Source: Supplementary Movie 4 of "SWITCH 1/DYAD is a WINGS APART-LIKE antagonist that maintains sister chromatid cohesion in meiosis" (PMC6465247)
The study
The authors examine how cohesin, the ring complex that holds sister chromatids together, is kept on and removed from chromosomes during meiosis in Arabidopsis. They use mutants of WAPL1 and WAPL2 (homologs of a known cohesin-removal factor) and of SWI1, a gene already known to be needed for meiotic sister chromatid cohesion.

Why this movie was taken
It follows male meiocytes of swi1 wapl1 wapl2 triple mutants, for comparison with wild type, swi1 and wapl1 wapl2. Green is REC8-GFP, a working reporter for the meiotic cohesin subunit REC8. Single panel, live confocal imaging of a dissected flower bud with exposed anthers. The supplement says it starts at an early zygotene-like stage and runs 21 h at 15 min intervals, but the printed clock goes from -1050 to 0 min over 36 frames, about 30 min per frame, so the identification rests on the caption and file order. What sets 0 min is not stated for this movie. Scale bar 10 µm.

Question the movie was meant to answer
Where is the REC8-GFP signal in these triple-mutant meiocytes, and how do its distribution and brightness behave over time?

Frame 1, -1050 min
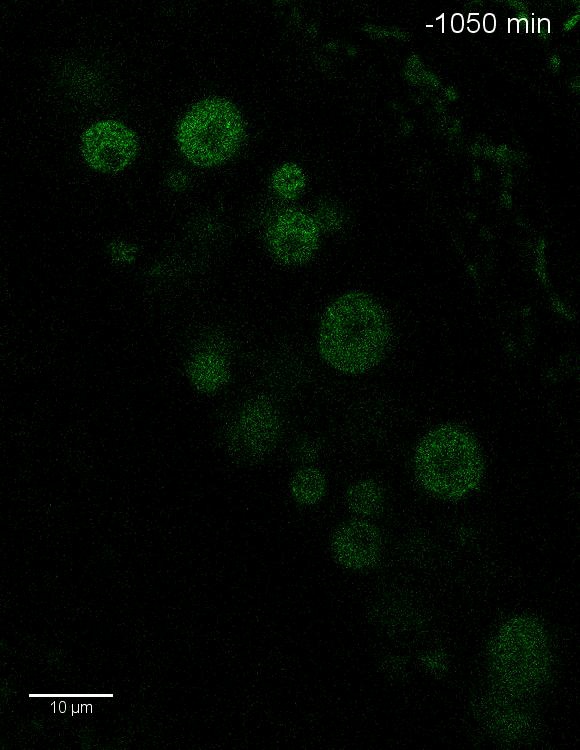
Male meiocytes inside the anther are in meiotic prophase, and REC8-GFP marks the cohesin subunit that helps close rings around sister chromatids. Normally, REC8 cohesin lines the chromosome axes and supports pairing and recombination. In other work, WAPL opens the rings and strips much of the cohesin during late prophase (PMC4102442), while separase cleaves the remainder: from the arms at anaphase I and from the centromeres at anaphase II. SWI1 is needed for sister cohesion. If it works by shielding cohesin from WAPL, then removing both WAPL homologs should let REC8 persist even without SWI1; this triple mutant tests that.

At this first time point REC8-GFP is concentrated in round nuclei, the largest about 9 µm across, with almost none in the cytoplasm. The signal is finely granular throughout the nucleoplasm, and at least one nucleus has a darker pocket, probably the nucleolus, which contains little chromatin. Distinct axial threads are not resolved at this noise level, so chromosome-bound and free REC8 cannot be separated. The smaller, dimmer discs are probably nuclei cut off-centre. The irregular patches along one flank are likely anther wall autofluorescence. No nucleus shows condensed chromosomes, consistent with the captioned early zygotene-like stage.

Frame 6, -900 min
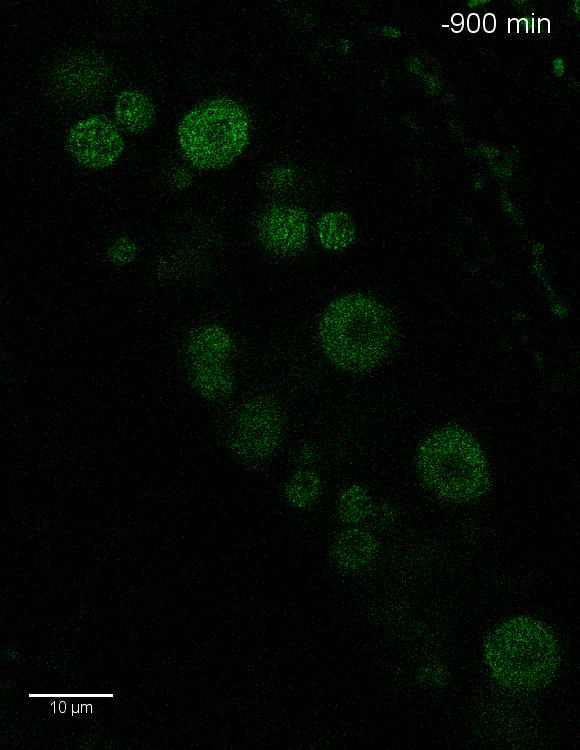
The meiocytes remain in prophase and keep REC8 in their nuclei: over 150 min the large nuclei stay round, hold roughly steady brightness and show almost no signal in the cytoplasm. In the brightest meiocyte, REC8-GFP looks like short strands curving around a dark pocket that is probably the nucleolus, but its texture is no coarser overall than an hour or two earlier, so it does not show axes becoming more distinct. The other large nuclei remain mostly granular, and no condensed chromosomes are visible.

Staying in the nucleus does not by itself report on WAPL: swi1 meiocytes, which still have WAPL, also keep granular REC8-GFP in their nuclei through prophase in the companion movie. The informative difference would be REC8 on the chromosomes, and nuclear brightness alone cannot separate bound from free REC8.

Nuclei appear and fade as the focal plane shifts, so those changes are not REC8 turnover. Several of the smaller discs keep sharp edges and sit in pairs. In other work a REC8:GFP reporter is seen only in meiocytes (PMC6559805), so they are probably meiotic: some cut off-centre, others perhaps truly small nuclei.

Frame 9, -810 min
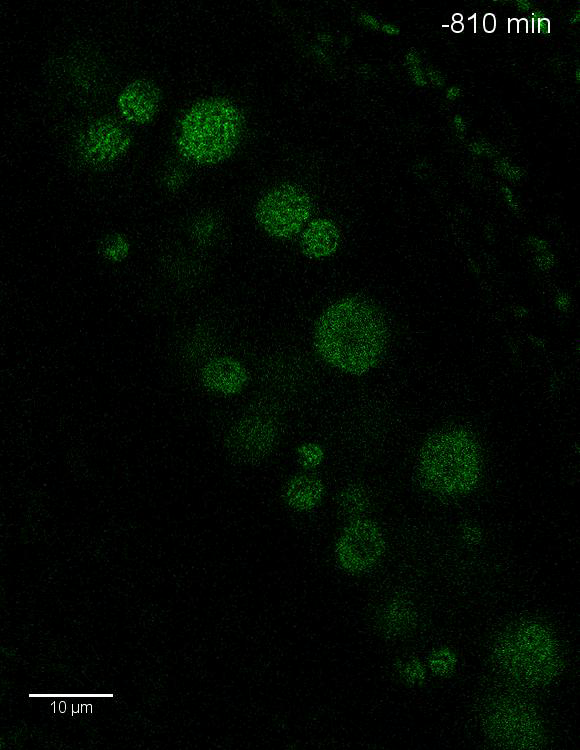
The meiocytes hold their REC8 through another 90 min of prophase, with no sign of stage progression. The large nuclei stay about 8-9 µm across, remain round and confine nearly all the REC8-GFP, which brightens slightly, by roughly a tenth in most of them. The gain may reflect continued accumulation of REC8, although a section that misses the nucleoli would also raise the average. Neither chromosome condensation nor signal escaping into the cytoplasm is visible, so there is no evidence of nuclear envelope breakdown or bulk cohesin loss.

The brightest nucleus shows a clear dark core during this interval, then looks filled with short strands. The nucleolus probably just left the optical section, because REC8 is unlikely to have invaded it. The texture switches between granular and stranded within 30 min, and scan noise may add streaks, so it is no guide to axis formation.

The smaller sharp-edged nuclei shift more than the large ones, and two come to lie nearly touching. They might be meiocyte nuclei moving within their cells, but tissue drift and refocusing could also explain this.

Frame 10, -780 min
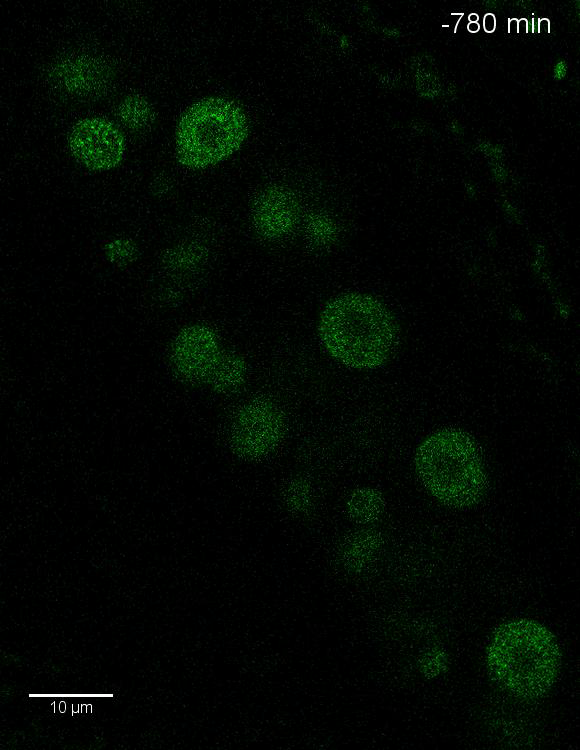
The meiocytes still hold REC8 in intact prophase nuclei, and 30 min has brought no visible stage change. The brightest nucleus again shows a dark core ringed by REC8-GFP. That supports my earlier view that the nucleolus had only left the optical section, since a nucleolus would hardly dissolve and rebuild this quickly. Weaker central dips have also become visible in other large nuclei, probably because the section now cuts nearer their middles. Their edges sharpen while the neighbouring pair of nuclei blurs, which fits a focal shift better than coordinated REC8 loss or gain.

REC8 fills the zone between nucleolus and nuclear edge, where the chromatin lies, with a short brighter strand beside the core of the brightest nucleus. It could be an axis segment, but continuous axes are not resolved. The cytoplasm stays nearly empty, so the nuclear envelope is probably intact. As in swi1 meiocytes, an intact envelope could hold free REC8 in the nucleus just as well as bound REC8, so persistence here does not yet speak for lost WAPL removal.

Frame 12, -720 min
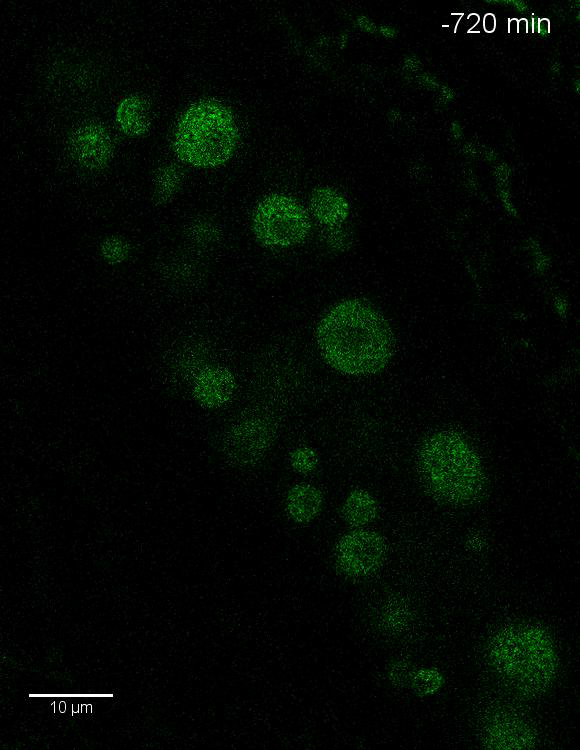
The meiocytes still retain REC8-GFP in prophase nuclei, and this hour brings no visible stage change: the large nuclei remain round and about 8-9 µm across, with neither condensed chromosomes nor cytoplasmic release. The brightest meiocyte again loses its dark core and looks granular throughout, which fits a section passing above or below the nucleolus. Its signal stays strong, so bulk cohesin loss is unlikely.

Smaller nuclei change more, but mostly through focus, since some neighbours sharpen as others blur. One in focus now, about 7 µm wide, reveals a ring of REC8-GFP around a dark core, with short bright strands alongside. This resembles the layout of the large nuclei, as expected if it too is meiotic.

Several small nuclei now form clear close pairs, often of unequal size. Two nuclei this close could share one meiocyte, or belong to neighbouring meiocytes cut at different depths; no cell borders are labelled, so I cannot choose.

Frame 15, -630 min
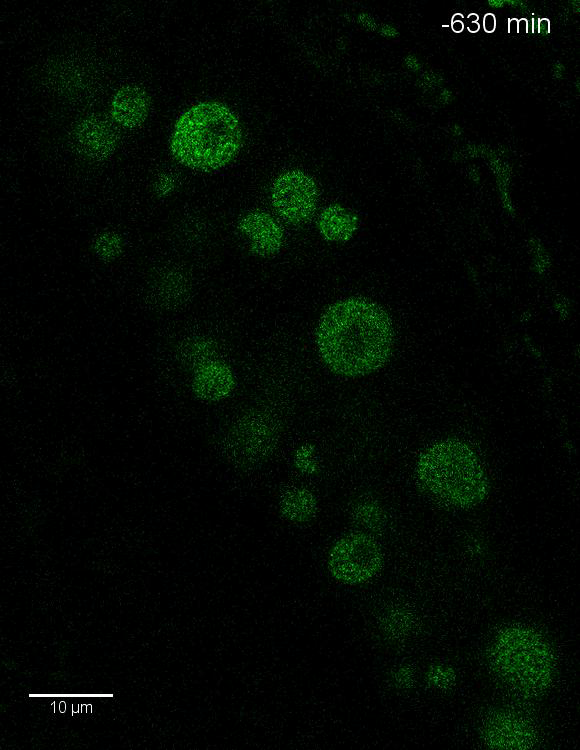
The meiocytes continue to hold REC8 in intact prophase nuclei, and they have been gaining it: REC8-GFP in the large nuclei is now about 40% brighter than at the start, even in sections that cut a nucleolus, while the autofluorescent anther wall has not brightened. Ongoing accumulation of REC8 is the likeliest reason. The large nuclei stay round and almost fixed in place, with cytoplasm nearly free of REC8-GFP and no condensed chromosomes. In the brightest meiocyte the nucleolus-like core reappears and now lies off-centre, while REC8-GFP around it looks coarse, with short curved strands. These could be stretches of chromosome axis, but such texture has come and gone before, so it does not show axis maturation.

The smaller nuclei do move: beside the large ones, one shifts about 3 µm relative to its steady neighbours, and a third sharpens next to it, where only a haze lay 30 min earlier. Drift of the whole tissue cannot explain this, so some nuclei probably migrate within their cells, perhaps carried by the cytoskeleton, although refocusing contributes. The newcomer's notch may be a nucleolus at its edge.

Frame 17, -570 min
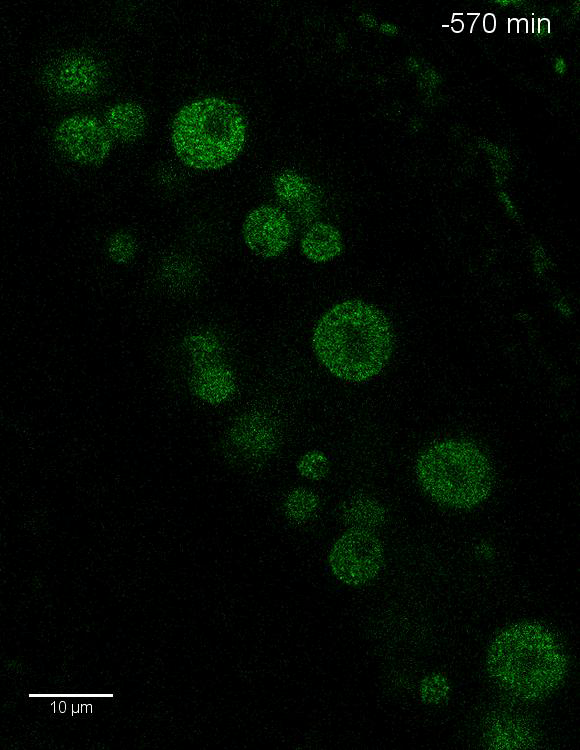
The meiocytes keep REC8 in intact prophase nuclei for another hour, with no condensed chromosomes or release into the cytoplasm, and the earlier rise in REC8-GFP levels off, with the signal staying near its peak. Several large nuclei look slightly wider and sharper-edged, most likely because the section cuts nearer their middles, so this hour alone is not evidence of growth.

In the brightest meiocyte, the nucleolus-like pocket remains visible and stays off-centre, now sharply outlined by REC8-GFP. In wild-type Arabidopsis meiocytes, the nucleolus moves from the centre to the nuclear edge as prophase progresses (PMC6559805), so its position fits the captioned stage, though a single optical section cannot show that it has just moved. Short strands persist around it, but continuous axes remain unresolved.

The nearby trio of smaller nuclei rearranges by a few micrometres within 30 min, while the large nuclei barely move. This strengthens the case for real nuclear movement, perhaps driven by the cytoskeleton, although overlap and refocusing prevent me from tracing each nucleus.

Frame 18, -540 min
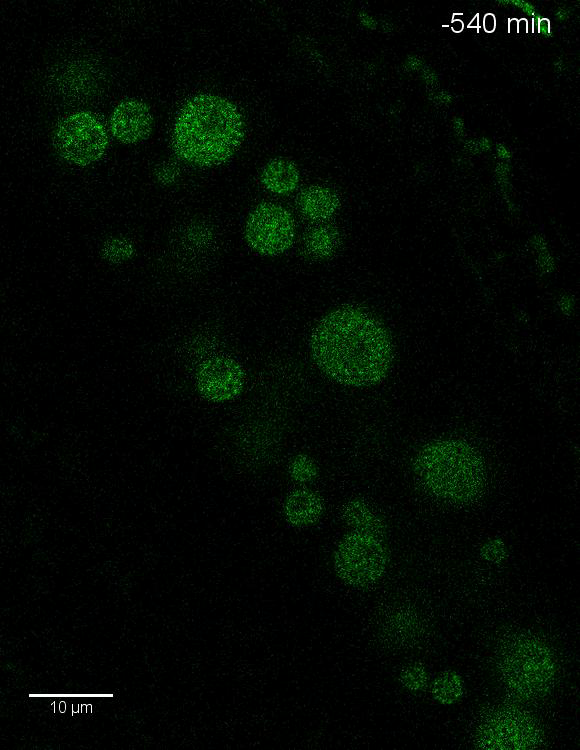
The meiocytes still hold REC8 in intact prophase nuclei, now about 8.5 h into the recording, with no condensed chromosomes and no release into the cytoplasm. The brightest meiocyte keeps its strong REC8-GFP signal while its off-centre nucleolar pocket becomes faint, and a large nucleus farther along the anther blurs. Both fit a change of focal depth better than nucleolar breakdown or cohesin loss. Chromosome-bound REC8 is still not resolved, so long retention in the nucleus alone cannot be credited to absent WAPL removal.

The smaller nuclei I called a trio are at least four: a nucleus has sharpened where haze lay 30 min ago, as the one below it softens. Some of the rearrangement I attributed to movement may therefore have been overlapping nuclei entering and leaving the section. Still, the upper one shifts almost 2 µm while its larger neighbour moves much less, so some true migration is likely. It now shows a dark core, probably a nucleolus, so it is a nucleus in its own right rather than the cap of a larger one. Another close pair appears farther down.

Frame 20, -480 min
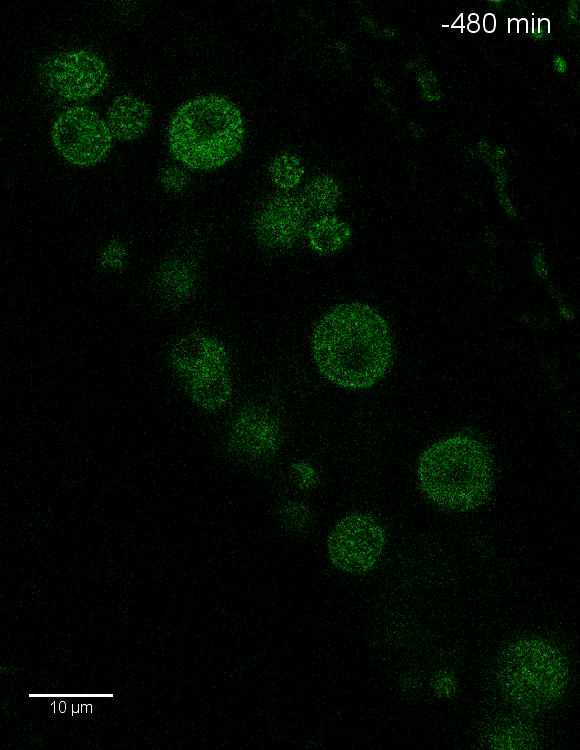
The meiocytes still keep REC8 in intact prophase nuclei, and this hour brings no stage change: no condensed chromosomes appear and the cytoplasm stays almost free of REC8-GFP. In the last 30 min, dark pockets become clear in the brightest meiocyte and two other large nuclei. Nucleoli would not be expected to swell in step, and hazes elsewhere sharpen into nuclei as others fade, so the section has probably moved to cut these cells nearer their middles. The recovered core confirms that the nucleolus in the brightest meiocyte had not broken down. REC8-GFP fills the zone around it without resolved axes; a dimming of about a tenth in the brightest meiocyte and the next one down is not convincing loss, since dark cores lower the average.

In the small cluster, one nucleus about 5 µm wide now resolves into a beaded shell around a dark core, perhaps chromatin pressed between nucleolus and envelope. Its larger neighbour blurs, and the cluster shifts little, so this interval adds scant support for migration. A dark core in so small a nucleus again suggests a genuinely small nucleus and not only an off-centre cut.

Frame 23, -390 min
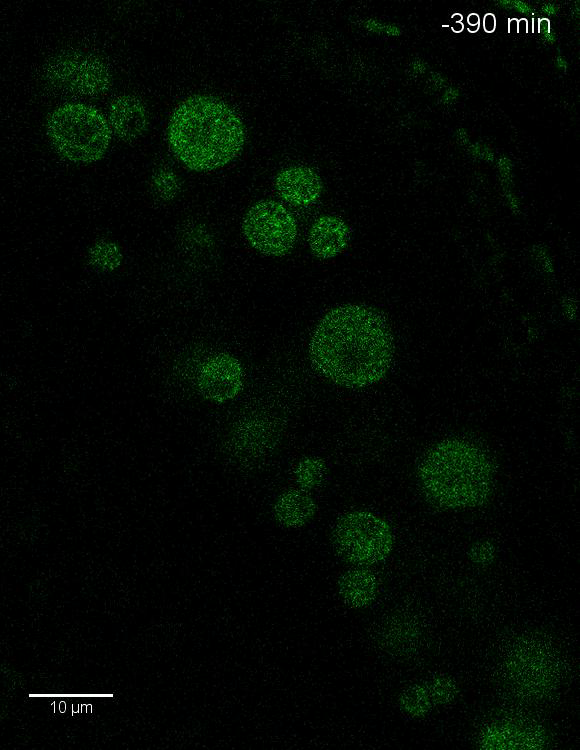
The meiocytes spend these 90 min still in prophase with REC8 held in intact nuclei, and those nuclei have grown: the large ones are now about 9-10 µm wide, against 8-9 µm at the start, without condensed chromosomes or cytoplasmic release. Wild-type meiocyte nuclei also enlarge during prophase (PMC6559805). REC8-GFP is somewhat dimmer than at its peak around -600 min, and dilution into a larger nucleus can account for much of this. In the brightest meiocyte the nucleolus-like core stays visible for the first hour, then REC8-GFP fills the section, again fitting a change of depth. The farthest large nucleus sharpens around its own dark core and then blurs.

The smaller nuclei tend to do the reverse. When large nuclei are cut through their cores, several small ones are faint; now that those cores are weak, small nuclei sharpen along the row, several in close pairs. They therefore probably lie at a somewhat different depth in the column of meiocytes. The former cluster resolves into three nuclei, so overlap probably accounts for more of its earlier rearrangement than I allowed.

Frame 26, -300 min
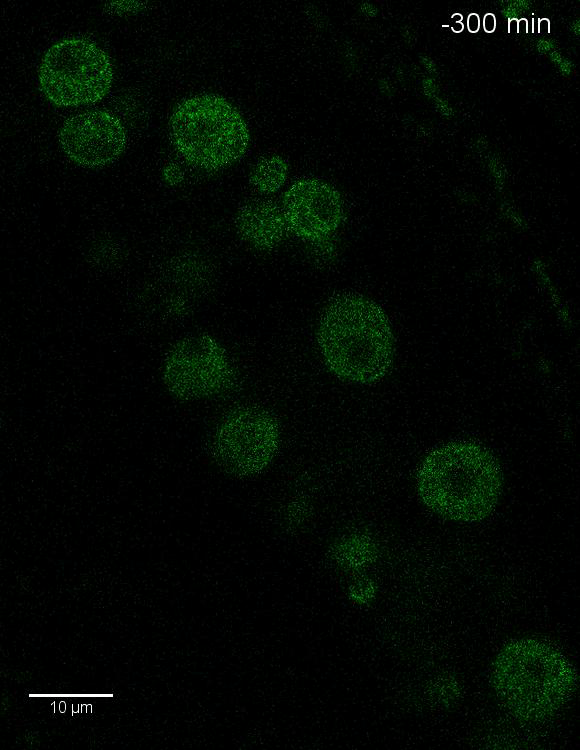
The meiocytes still hold REC8 in intact prophase nuclei, with no condensed chromosomes and no release into the cytoplasm, so the cells show no sign of leaving prophase 12.5 h into the recording. REC8-GFP in the large nuclei dims by roughly a fifth over these 90 min and is back near its starting level. Nuclear growth dilutes it, and bleaching or turnover may add to this; swi1 nuclei rise and dim in a similar way in their own movie, so the dimming does not reveal WAPL activity.

Some large nuclei do lose their roundness. The one midway along the row lengthens to about 9 by 11 µm and stays oval for two time points, and the brightest meiocyte turns briefly angular. In Arabidopsis, envelope SUN proteins are needed for rapid prophase chromosome movements, and in other species such forces can deform the nucleus (PMC11252379), so similar pulling is possible here, but a shift of tissue or focus could also change the outline.

The brightest meiocyte's core shows, moves off-centre, then fades while the farther large nuclei reveal theirs, consistent with depth changes. Several small nuclei blur as larger ones, 7–9 µm wide, emerge from haze with pockets of their own, so meiocyte nuclei of all sizes overlap in depth.

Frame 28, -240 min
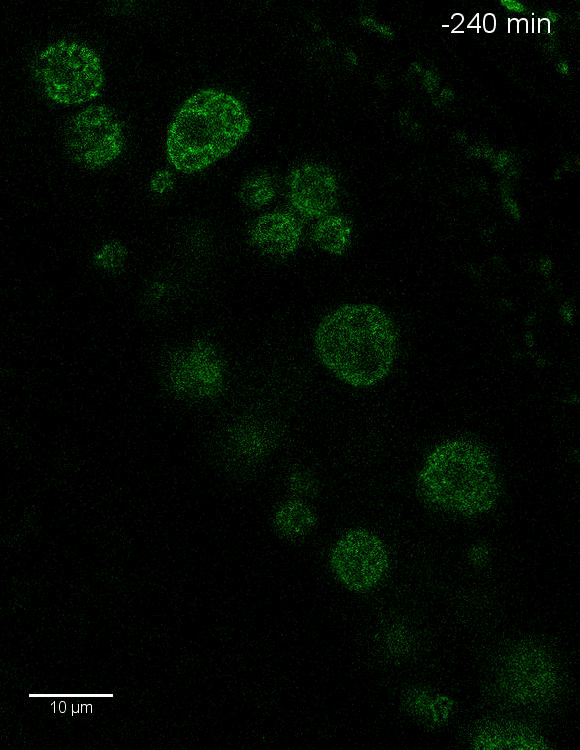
REC8 in the brightest meiocyte now appears to lie largely on chromosome threads: even granules give way over the hour to curved strands around the nucleolus-like core and a line of signal along the nuclear edge. This is the best evidence so far for chromosome-bound cohesin, although continuous axes still cannot be traced. The two large nuclei next to it also turn coarse, one with bright beads around its margin, while those farther along the anther stay granular. This end may be advancing first, or simply be in sharper focus.

The same nucleus stretches progressively into an egg about 8 by 11 µm, narrowing toward a small nucleus at its tip, whereas the previously oval nucleus midway along the row rounds up. Such reversible, cell-by-cell deformation suggests forces on the envelope, perhaps from the cytoskeleton, though a tilted section could contribute. Dark cytoplasm and a smooth outline suggest that the envelope remains intact. A fourth small nucleus in the cluster sharpens from the haze noted earlier, again supporting overlap in depth.

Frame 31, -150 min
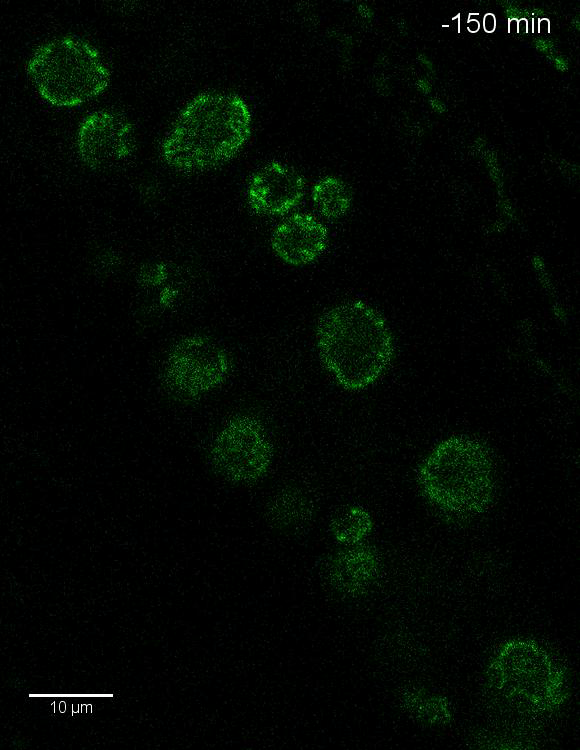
REC8 is being redistributed inside the meiocyte nuclei: much of it now lies in beads and short thick strands along the nuclear edge, leaving the interior dimmer. Chromosomes are probably compacting against the envelope with cohesin still bound, as in late prophase, though selective loss of interior REC8 could contribute. Focus alone is a poor explanation, because earlier sections through nuclear cores showed granular signal rather than beaded rims.

The change spreads unevenly. Coarse strands came first at one end; a cluster nucleus gains rim beads within 30 min, the large mid-row nucleus follows over the next hour, and the farthest nucleus sharpens with curved strands by the end. One large neighbour remains mostly granular. This favours staggered progression over my alternative of sharper focus at one end.

Smooth outlines and dark cytoplasm suggest that envelopes remain intact. Smaller nuclei develop the same beads at the same time as the large ones, as expected if they too are meiotic and share the same cell-cycle state.

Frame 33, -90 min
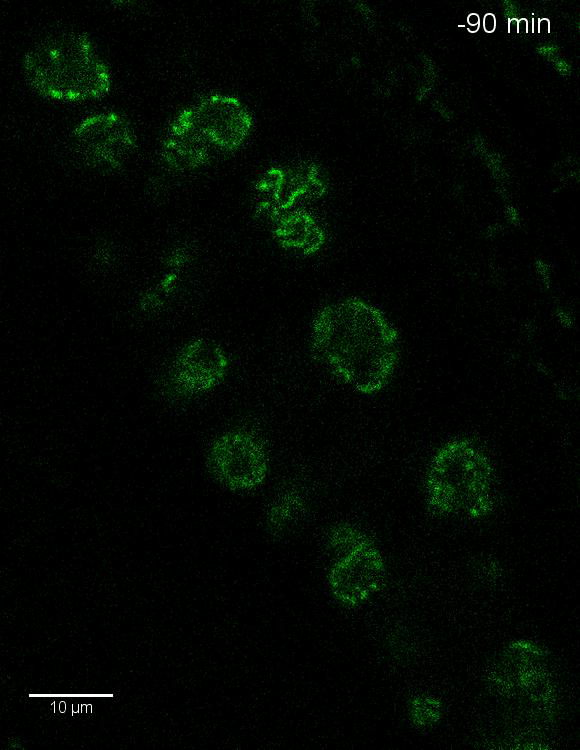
REC8 now clearly sits on chromosome threads. In the cluster, beaded rims give way within 30 min to thick rods, and by -90 min one curving strand can be followed for several micrometres. This settles much of my earlier doubt about free versus bound REC8, at least in these nuclei: cohesin remains on compacting chromosomes without SWI1 when both WAPL homologs are gone. In the swi1 movie, where WAPL is present, nuclei stay granular with no such rods right up to envelope breakdown, so the contrast is what SWI1 shielding cohesin from WAPL would predict.

The earlier rim beads were probably such threads cut across beneath the envelope, so selective loss of interior REC8 is less needed as an explanation. The two upper cluster nuclei lose their separate smooth outlines, through a grazing section, overlap or envelope breakdown; these cannot be told apart here.

The large nucleus that had stayed granular now becomes beaded too, supporting staggered compaction along the anther. The egg-shaped nucleus shows REC8 bands curving around a dimmer pocket. No clear chromosome separation or bulk REC8 loss is visible.

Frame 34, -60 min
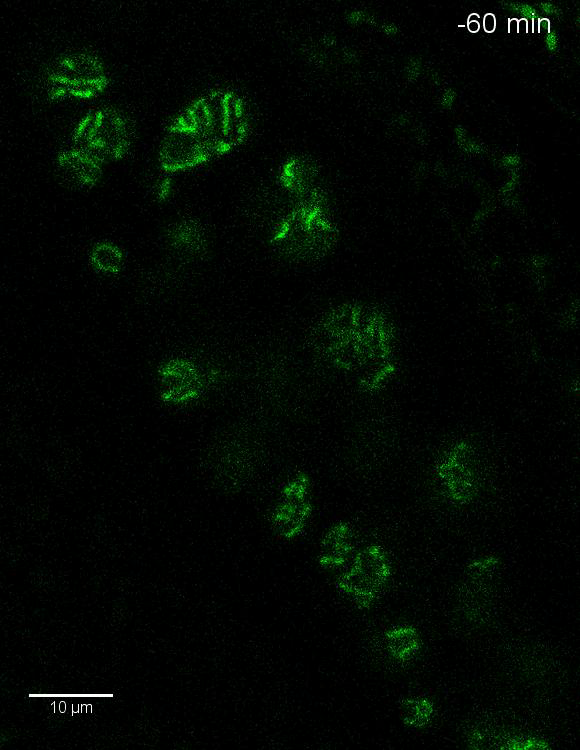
REC8 now lies on distinct chromosome threads in meiocytes along much of the anther. In the egg-shaped nucleus, the beaded rim and faint interior bands give way within 30 min to thick strands, several nearly parallel and the longest about 5 µm. Probably the chromosomes are compacting further with cohesin still bound, although the section may also now run along threads beneath the envelope that it previously cut across. Either way, this supports bound REC8 well beyond the cluster.

Similar rods appear in the nuclei at the same end and in the mid-row nucleus that had a beaded rim, so the stagger has narrowed. The egg-shaped nucleus keeps its tapered outline and a dim pocket, probably its nucleolus, suggesting an intact envelope. The cluster shows fewer rods amid haze, which could be defocus, REC8 release or both.

Several small nuclei also carry rods, so their chromosomes compact together with those of the large nuclei. One remains a thin ring about 4 µm wide, perhaps a very small nucleus holding only a few chromosomes, or the cap of a larger one.

